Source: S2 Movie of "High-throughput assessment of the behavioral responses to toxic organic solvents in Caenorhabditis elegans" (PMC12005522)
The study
The author soaks young adult C. elegans in buffer containing one of 30 organic solvents, moves them to an agar plate, films them and measures speed, immobility and posture with tracking software.

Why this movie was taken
It is the solvent-treated example of the tracking assay; S1 Movie is the companion after buffer without solvent. Worms (no mutant named, presumably wild-type N2) were soaked for 1 h in buffer with 0.5% benzyl alcohol, then placed in a droplet (about 50 worms in the protocol) on a solvent-free, food-free agar plate, and excess liquid was wiped away. Single stereomicroscope view. Green outlines, central lines, centre dots and numbers are WormLab overlays on tracked worms, not fluorescence; the small yellow squares are not explained. Worms without an overlay are not being tracked at that moment. The protocol records at 30 frames per second and analyses 50 s; no clock or scale bar is visible, but adults are about 1 mm long. The treatment is not labelled in the frames and comes from the caption.

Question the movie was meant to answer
How do worms move on agar after 1 h in 0.5% benzyl alcohol: forward, in reverse, or not at all, and how fast?

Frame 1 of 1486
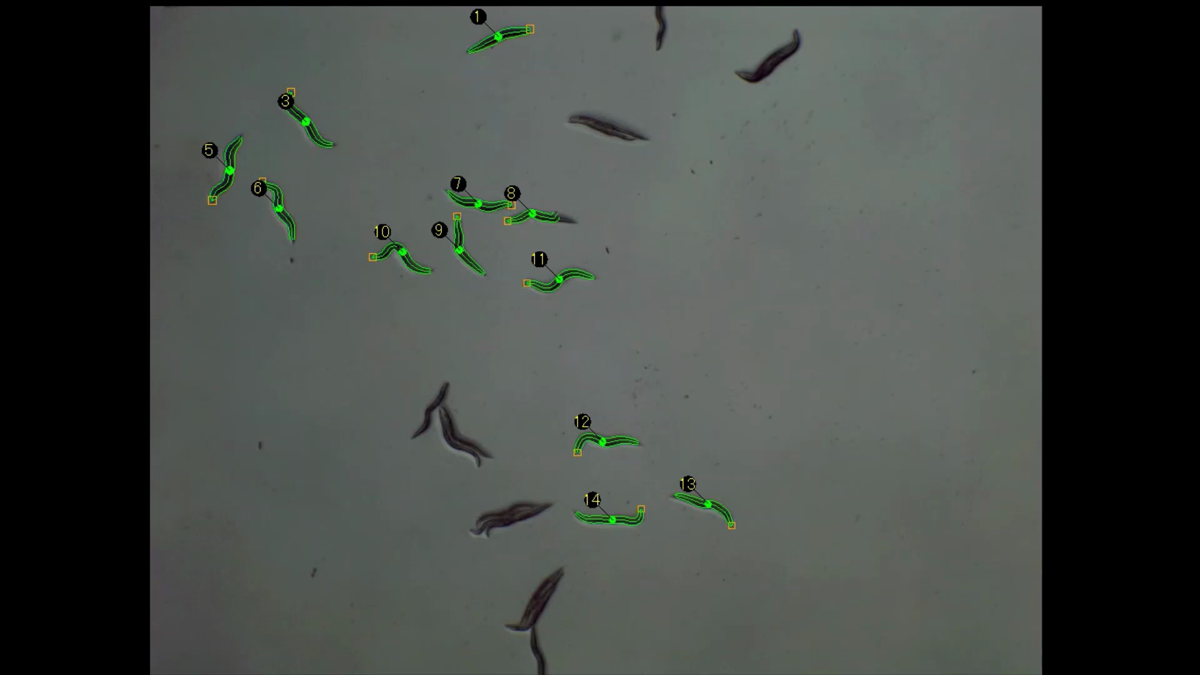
Each adult worm crawls by passing dorsoventral bends along its body. Cholinergic motor neurons contract body-wall muscle on one side while GABAergic neurons relax the opposite side, and stretch feedback carries each bend to the next segment. The pressurised body and elastic cuticle resist the muscles, and thin-film surface tension presses the worm to the agar, giving the bends grip. In untreated worms, command interneurons select direction: AVB and PVC favour forward crawling through B-type motor neurons, AVA, AVD and AVE reversal through A-type.

The experiment asks what this system can still do after an hour in benzyl alcohol, a small amphiphilic alcohol known elsewhere to disorder membranes and act as a local anaesthetic. It could act on neurons, synapses or muscle, and may be washing out on the solvent-free agar.

At this moment the worms hold curved postures. Some form a shallow S (worm 11), while others are nearly straight with one sharply bent end (12 and 14), so bending is uneven along the body. Several untracked worms lie side by side in bundles, probably drawn together by residual liquid. The bends could be travelling waves or frozen postures; a single frame cannot distinguish crawling, reversal and paralysis.

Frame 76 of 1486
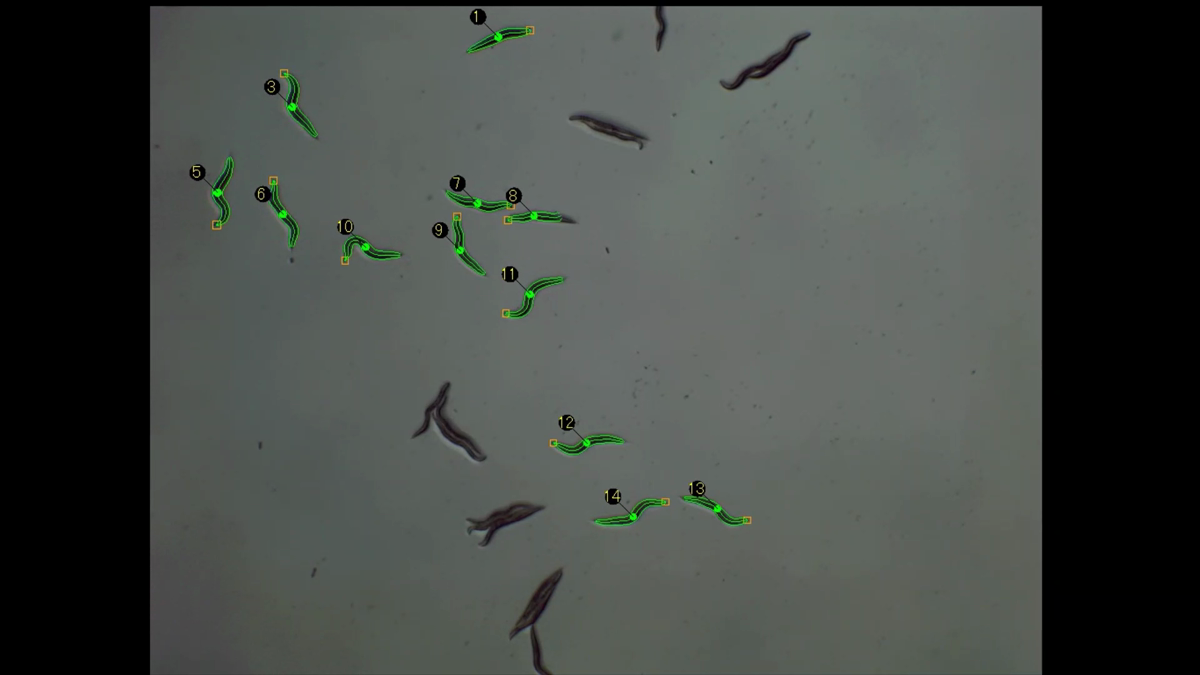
Several worms are still propagating coordinated locomotor waves, so an hour in benzyl alcohol has not silenced their motor circuit. In worm 10, a bend formed near the leading end travels back past the midbody, the opposite bend follows, and then a new one forms in front: most of a cycle in about 2.5 s at the protocol's frame rate. The body advances nearly half its length, a little under 0.2 mm/s, and worm 11 keeps up with it. Worms 3, 5, 12, 13 and 14 also advance, with their tapered ends trailing, so this is probably forward crawling driven by AVB and B-type motor neurons. Their bends are therefore travelling waves, not frozen postures.

Worm 6 does the opposite: its tail backs up by about a tenth of a body length, near 0.04 mm/s, while the rear bend slips headward along its body. That is a short, slow reversal, presumably driven by AVA and A-type motor neurons, so the backward circuit can also still run.

Worms 1, 7 and 9 keep their shape and place, and 8 barely moves. Crawlers on the same agar make a general loss of grip unlikely. Uneven drug effect or recovery could explain this split, but so could ordinary pausing over so short an interval.

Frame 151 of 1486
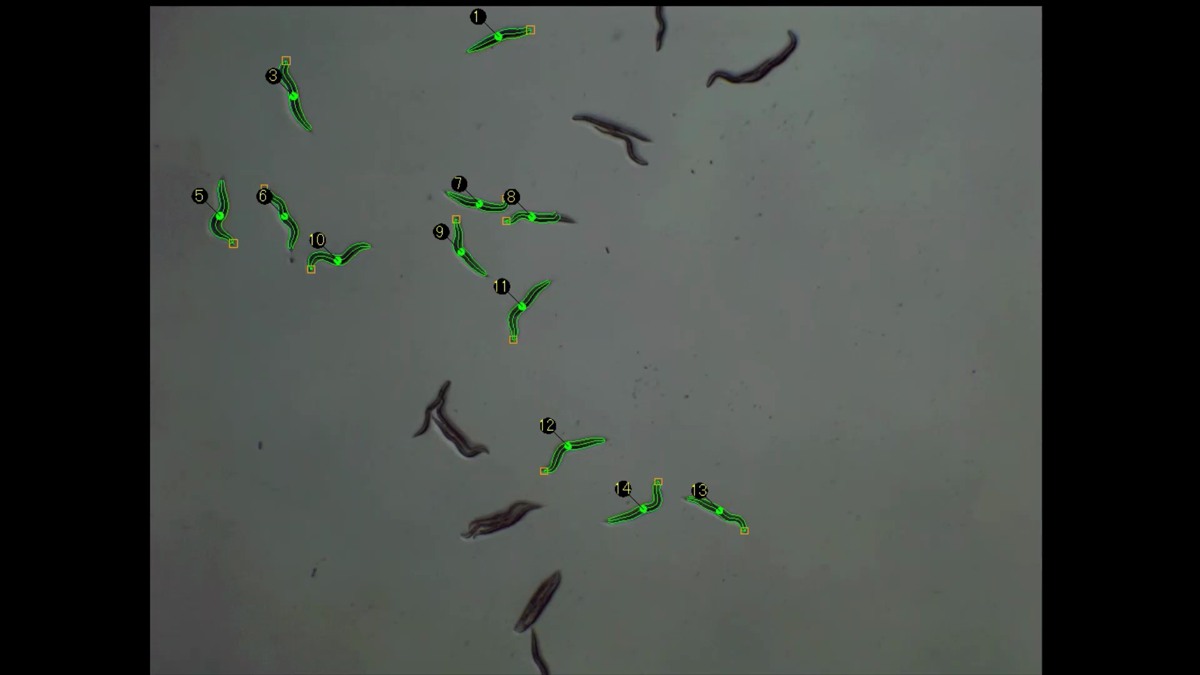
The motor circuit is still running at very different rates in different worms, so the split now spans about 5 s. Worm 10 runs through most of another cycle of about 3 s, its bends travelling rearward as it advances about 0.4 body length, near 0.17 mm/s. Worm 5 is somewhat slower, and 3, 11, 12 and 14 slower still. In 12, a bend made near the front reaches midbody, so motor neurons and muscle are still passing curvature along the trunk.

Worm 6 ends its reversal: its rear backs up only slightly further and then stays put, while its front swings sideways. Switching from backing to a stationary head swing, without setting off forward, suggests weak trunk drive in both directions, though a pause would look similar.

Worms 1 and 9 stay almost still, while 7, 8 and now 13 bend mainly at the front with little travel. Head muscles have their own motor neurons, so head bending may continue while trunk waves are weak.

Untracked worms are active too: one bends away from its bundled neighbour, and a pair creeps forward. Missing overlays therefore do not mean paralysis.

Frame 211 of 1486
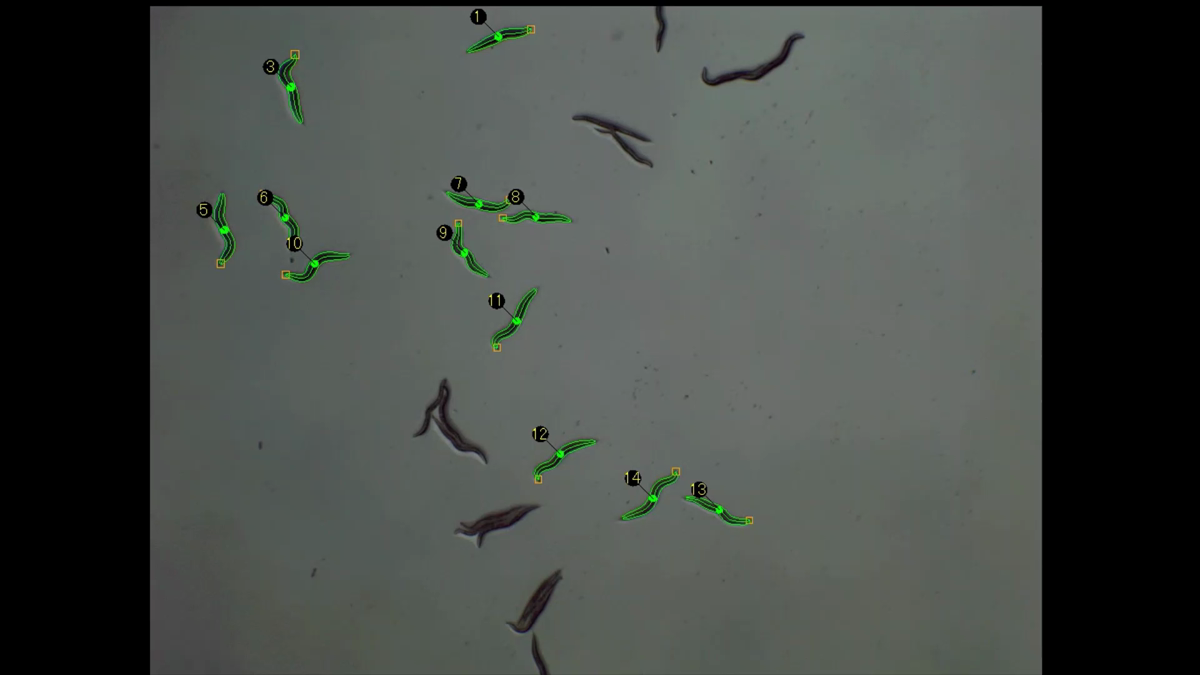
The faster crawlers lay down bends at the front and thread the body through them, so their slower travel probably reflects slow wave generation more than slipping. Over about 2 s, worm 10 reverses its front bend while the previous one stays almost fixed on the agar, ending up near midbody. It moves about 0.3 body length, near 0.15 mm/s. Worm 14 likewise slides through its bend, at about 0.1 mm/s. Worms 5 and 11 are similarly slow, 12 and 3 slower still. With a bend gripping the agar, speed depends on how fast motor neurons and muscle pass it rearward.

Worms 1, 6 and 7 hold still. Worm 13 straightens its bent front without travelling, again activity confined to the front. Worm 9 eases slightly rearward, too little to call a reversal, and worm 8's apparent shift is mainly an outline now including its tail.

In the untracked bundles, ends bend and protrude while the trunks barely move; residual liquid probably restrains them, so their immobility cannot be attributed to the solvent alone.

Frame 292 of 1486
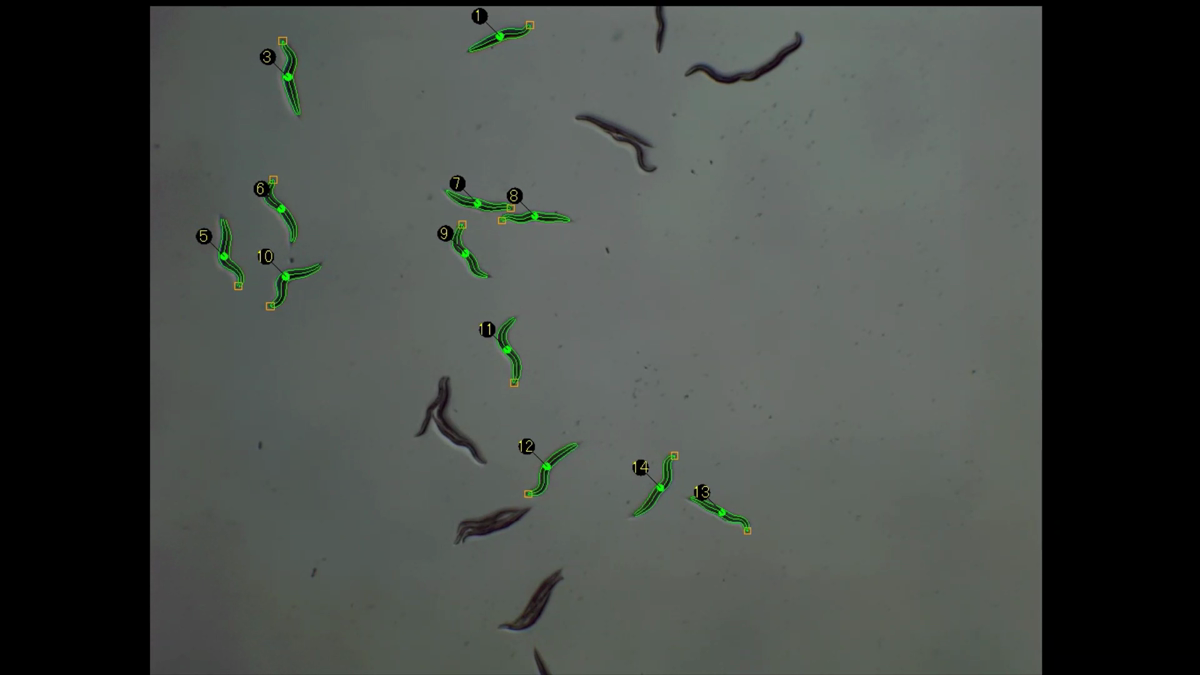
The crawling worms are still moving forward, and two make deep bends that steer them, so the drug-exposed circuit and muscle can still produce strong curvature. In worms 10 and 11 the front swings across to the opposite side, and over about 2.7 s the resulting sharp bend passes back to midbody while the trunk follows through it, redirecting both animals. No reversal comes first. Head motor neurons probably set the bend, and B-type motor neurons relay it.

Both advance about 0.4 body length, near 0.15 mm/s. Worm 11 was slower before, so crawling rate varies within an animal and does not simply reflect a fixed drug dose. Worm 5 is close behind, with 12, 14 and 3 slower.

Worm 6 now sets off forward: its front extends and its rear follows by about a tenth of a body length, regaining most of the ground it lost when it backed up. Its trunk can therefore be driven both ways, presumably by A-type motor neurons first and B-type now. Worm 13 re-bends its front with only a slight advance. Worms 1, 7, 8 and 9 hold their places despite small end movements in some, which argues against complete paralysis in those but leaves weak trunk drive or pausing possible.

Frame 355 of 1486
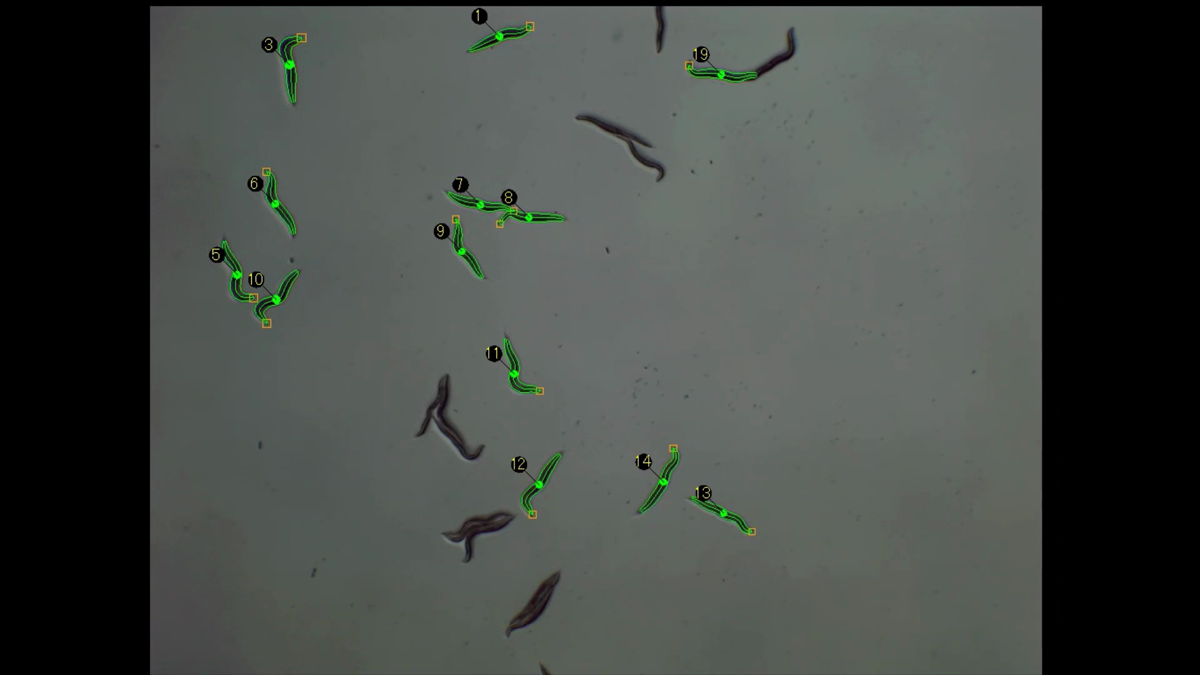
The crawlers are still propelling themselves forward while their front bends alternate, so head oscillation and trunk propagation remain coupled. Over about 2.1 s, worm 10's front reaches to one side, then swings sharply to the other as the earlier bend shifts rearward. Worms 5 and 11 turn their fronts almost crosswise, and all three advance about 0.3 body length, near 0.15 mm/s. Worm 12 follows at about 0.1 mm/s. Worm 3 also makes a deep front bend but travels only half as far, and 14 has slowed, so strong head bending does not ensure rapid progress.

Worm 6's rear keeps following its front, by nearly another tenth of a body length, so its forward drive persists but stays weak. Worm 8 creeps forward similarly; 1, 7, 9 and 13 barely travel.

One untracked worm bends sharply out of its bundle, showing that its muscles can overcome some of the restraint. Worm 19 is part of an already visible pair. No reversal occurs in this interval.

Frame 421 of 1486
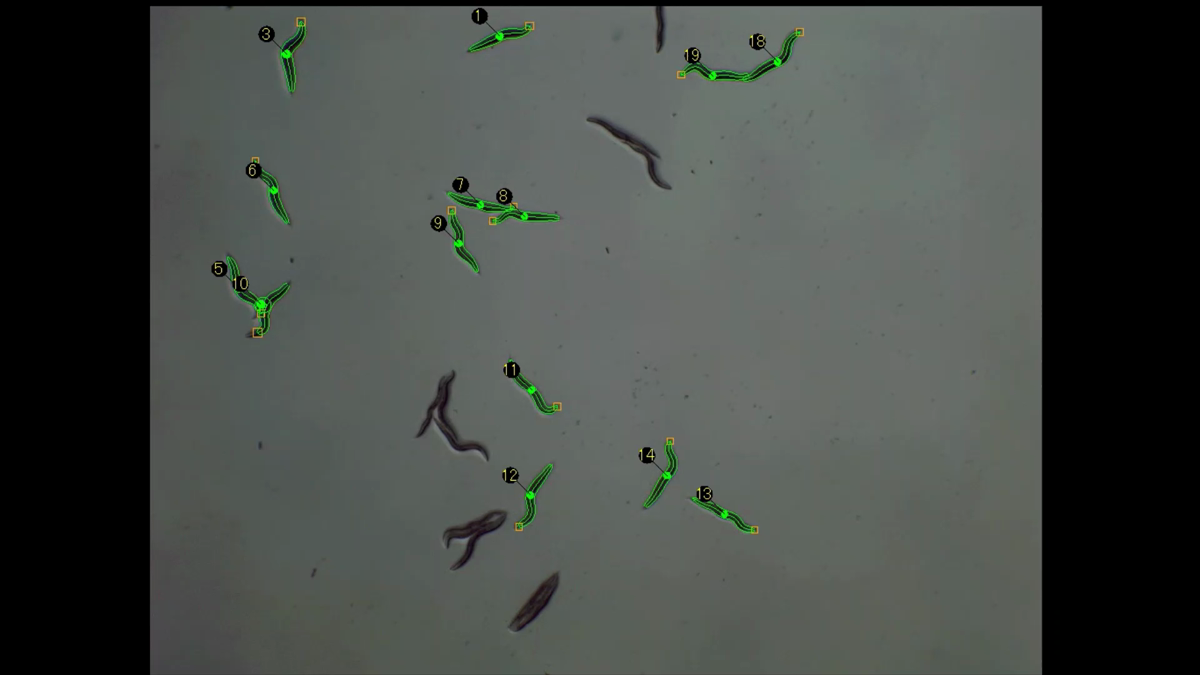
The split between crawlers and stationary worms is loosening, so stillness in some treated animals was not lasting paralysis. Worm 9, nearly still until now, takes an S shape and carries its whole body forward about a tenth of a length in 2.2 s. Worm 6 advances nearly 0.2 length, around 0.08 mm/s, its rear keeping pace with its front. Their B-type motor neurons are probably driving trunk waves more strongly, through drug washout or simply the end of a pause. Worm 8 still creeps; 1, 7 and 13 barely travel.

Worm 11 swings its front across and back while advancing 0.3 length, near 0.15 mm/s. Worms 12 and 3 are slower, and 14 slower still. Worm 5's head meets worm 10's flank, and both slow to roughly 0.1 mm/s. In untreated worms, nose touch often triggers reversal through ASH and AVA; none is visible here, but the contact may be glancing and overlapping outlines obscure it.

Worms 18 and 19, joined at their rear ends, extend in opposite directions.

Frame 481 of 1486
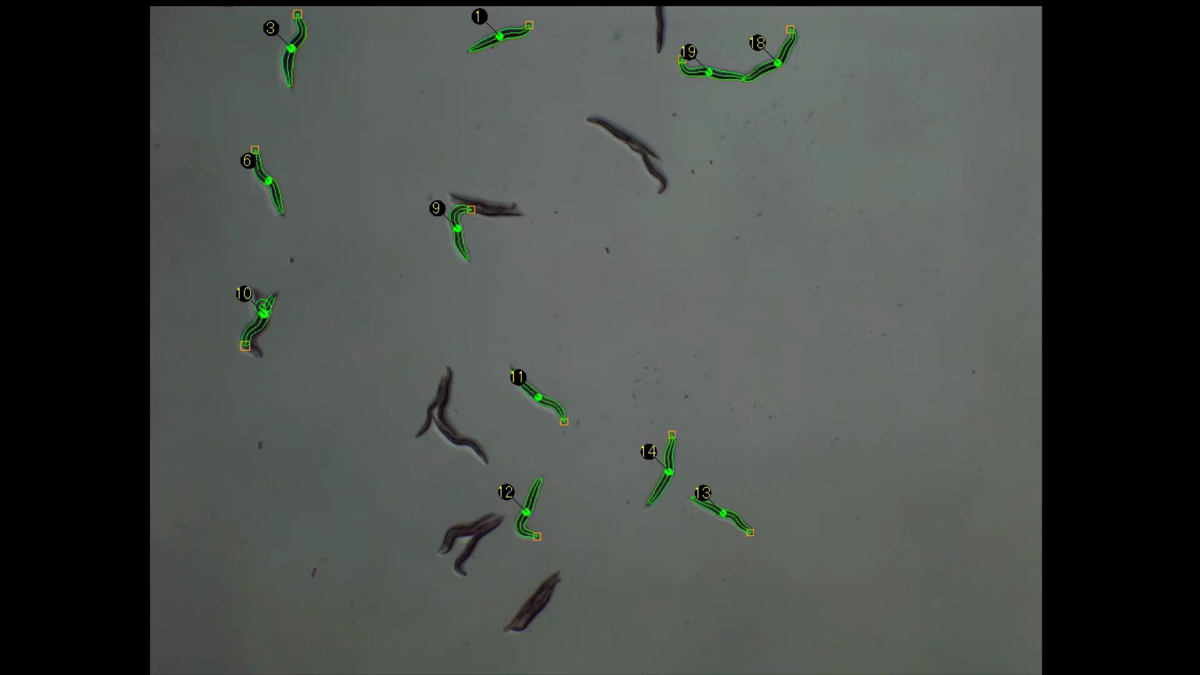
Worms 8 and 9, both hardly moving earlier, are now crawling, strengthening the case that their stillness was a pause or a recoverable weakness. Worm 8 slides about half a body length along worm 7 in 2 s, roughly 0.25 mm/s, the fastest travel so far; capillary pull from liquid between them may add to its own trunk waves. Its outline then disappears as the bodies merge, so the tracker loses an animal that is moving.

Worm 9 advances about 0.2 length, and on reaching this pair its front bends sharply along them without a visible reversal. This could be active steering, guidance by the neighbours or capillary attraction. Worms 5 and 10 keep moving forward as they draw together and overlap, but their separate paths are uncertain.

Worm 12 swings its front across while advancing 0.25 length. Worms 11 and 6 move near 0.07 mm/s, 3 slower; 13 and 14 barely travel, and 1 stays still. Worms 18 and 19 bend their fronts while their joined ends stay put.

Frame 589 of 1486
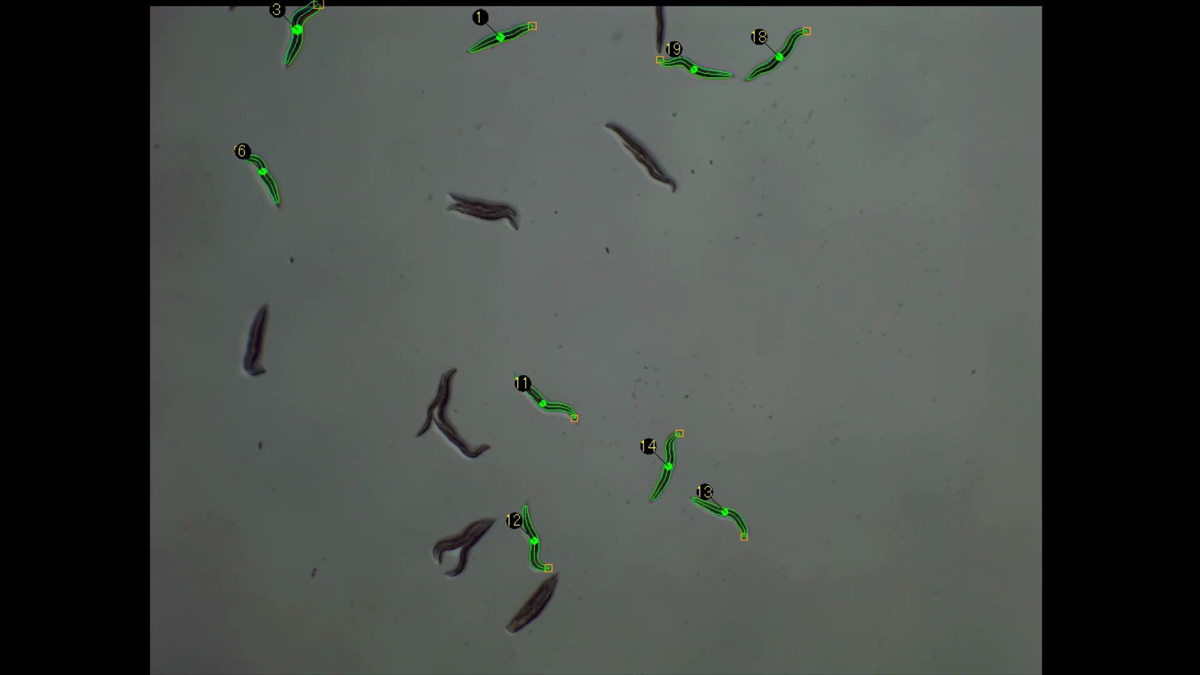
Neighbouring worms are being drawn into side-by-side contact while their motor circuits keep working, which favours capillary attraction over drug-induced clumping. Worm 9's front most likely slides straight along the underside of the 7-8 pair, advancing about 0.4 body length in 1.4 s; the loop its outline draws is a tracking error across the overlapping bodies. Its trailing half then swings flush alongside within about 0.8 s. Both movements outpace its own earlier crawling, so liquid between the cuticles probably zips it in, adding to its trunk waves. One front end of the bundle bends again afterward, so at least one of these worms is still using its muscles. Worms 5 and 10 also line up, yet the pair advances roughly 0.35 body length in 3.6 s, near 0.1 mm/s. All three lose their outlines while still moving.

Contact can also be broken: worm 19 crawls about 0.2 length and pulls its rear free of worm 18, whose front reaches forward.

Worm 12 advances 0.4 length, near 0.11 mm/s, with 3 slower and 6 slower still. Worm 11 has dropped to about 0.03 mm/s although its front still swings. Worms 13 and 14 move mainly their fronts; 1 remains still. No reversal is evident.

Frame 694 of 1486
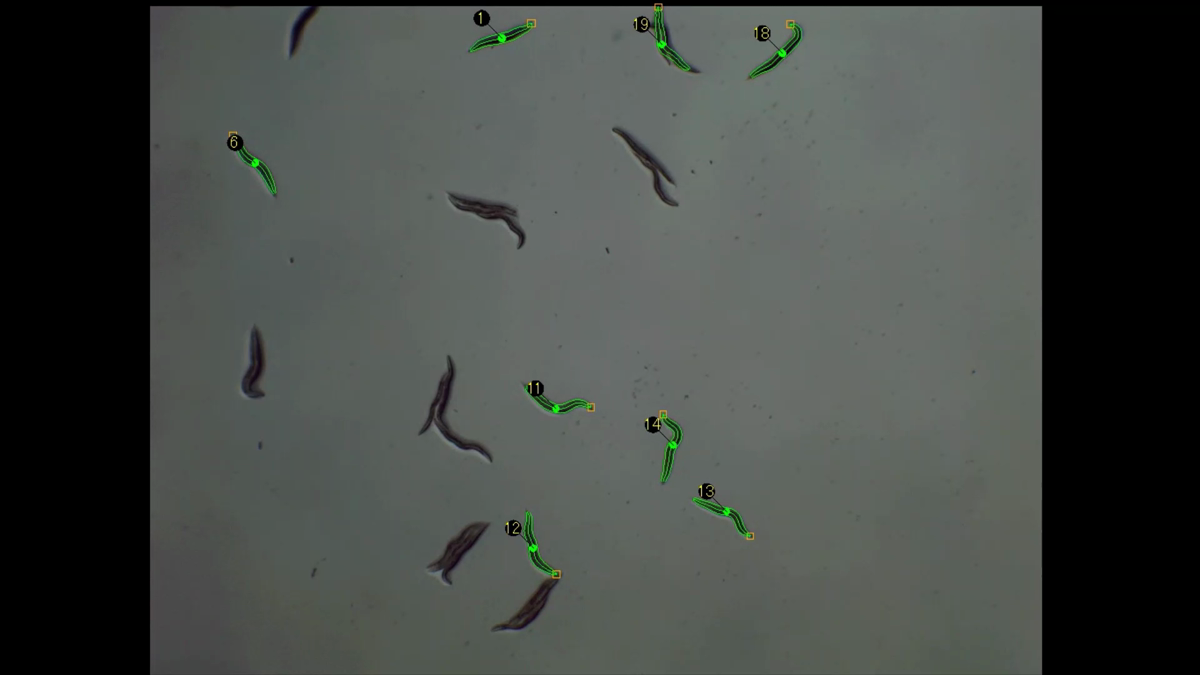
The motor circuit can still restart in a slow worm, so low speed here keeps changing rather than marking a fixed level of impairment. Worm 14, which was moving mainly its front, now curls that front sharply and draws its whole body forward about 0.3 length in 3.5 s, near 0.09 mm/s. Worm 11 swings its front to the opposite side, and the bend passes back toward midbody, yet it makes only about 0.05 mm/s, so a complete wave still yields little travel. Worm 12 slows to about 0.03 mm/s as its front reaches a bundle, with no reversal. Worm 6 creeps, 18 bends over a fixed rear, 13 barely moves and 1 stays still.

Two splayed worms in one bundle close their gap within about 2 s, again fitting capillary zipping. Worm 19 slides alongside a neighbour, so its outline is now unreliable. Elsewhere bundled worms push their fronts outward, and one pair advances about 0.3 length, showing muscle drive despite restraint. Worm 3 loses its outline while still crawling out of the field.

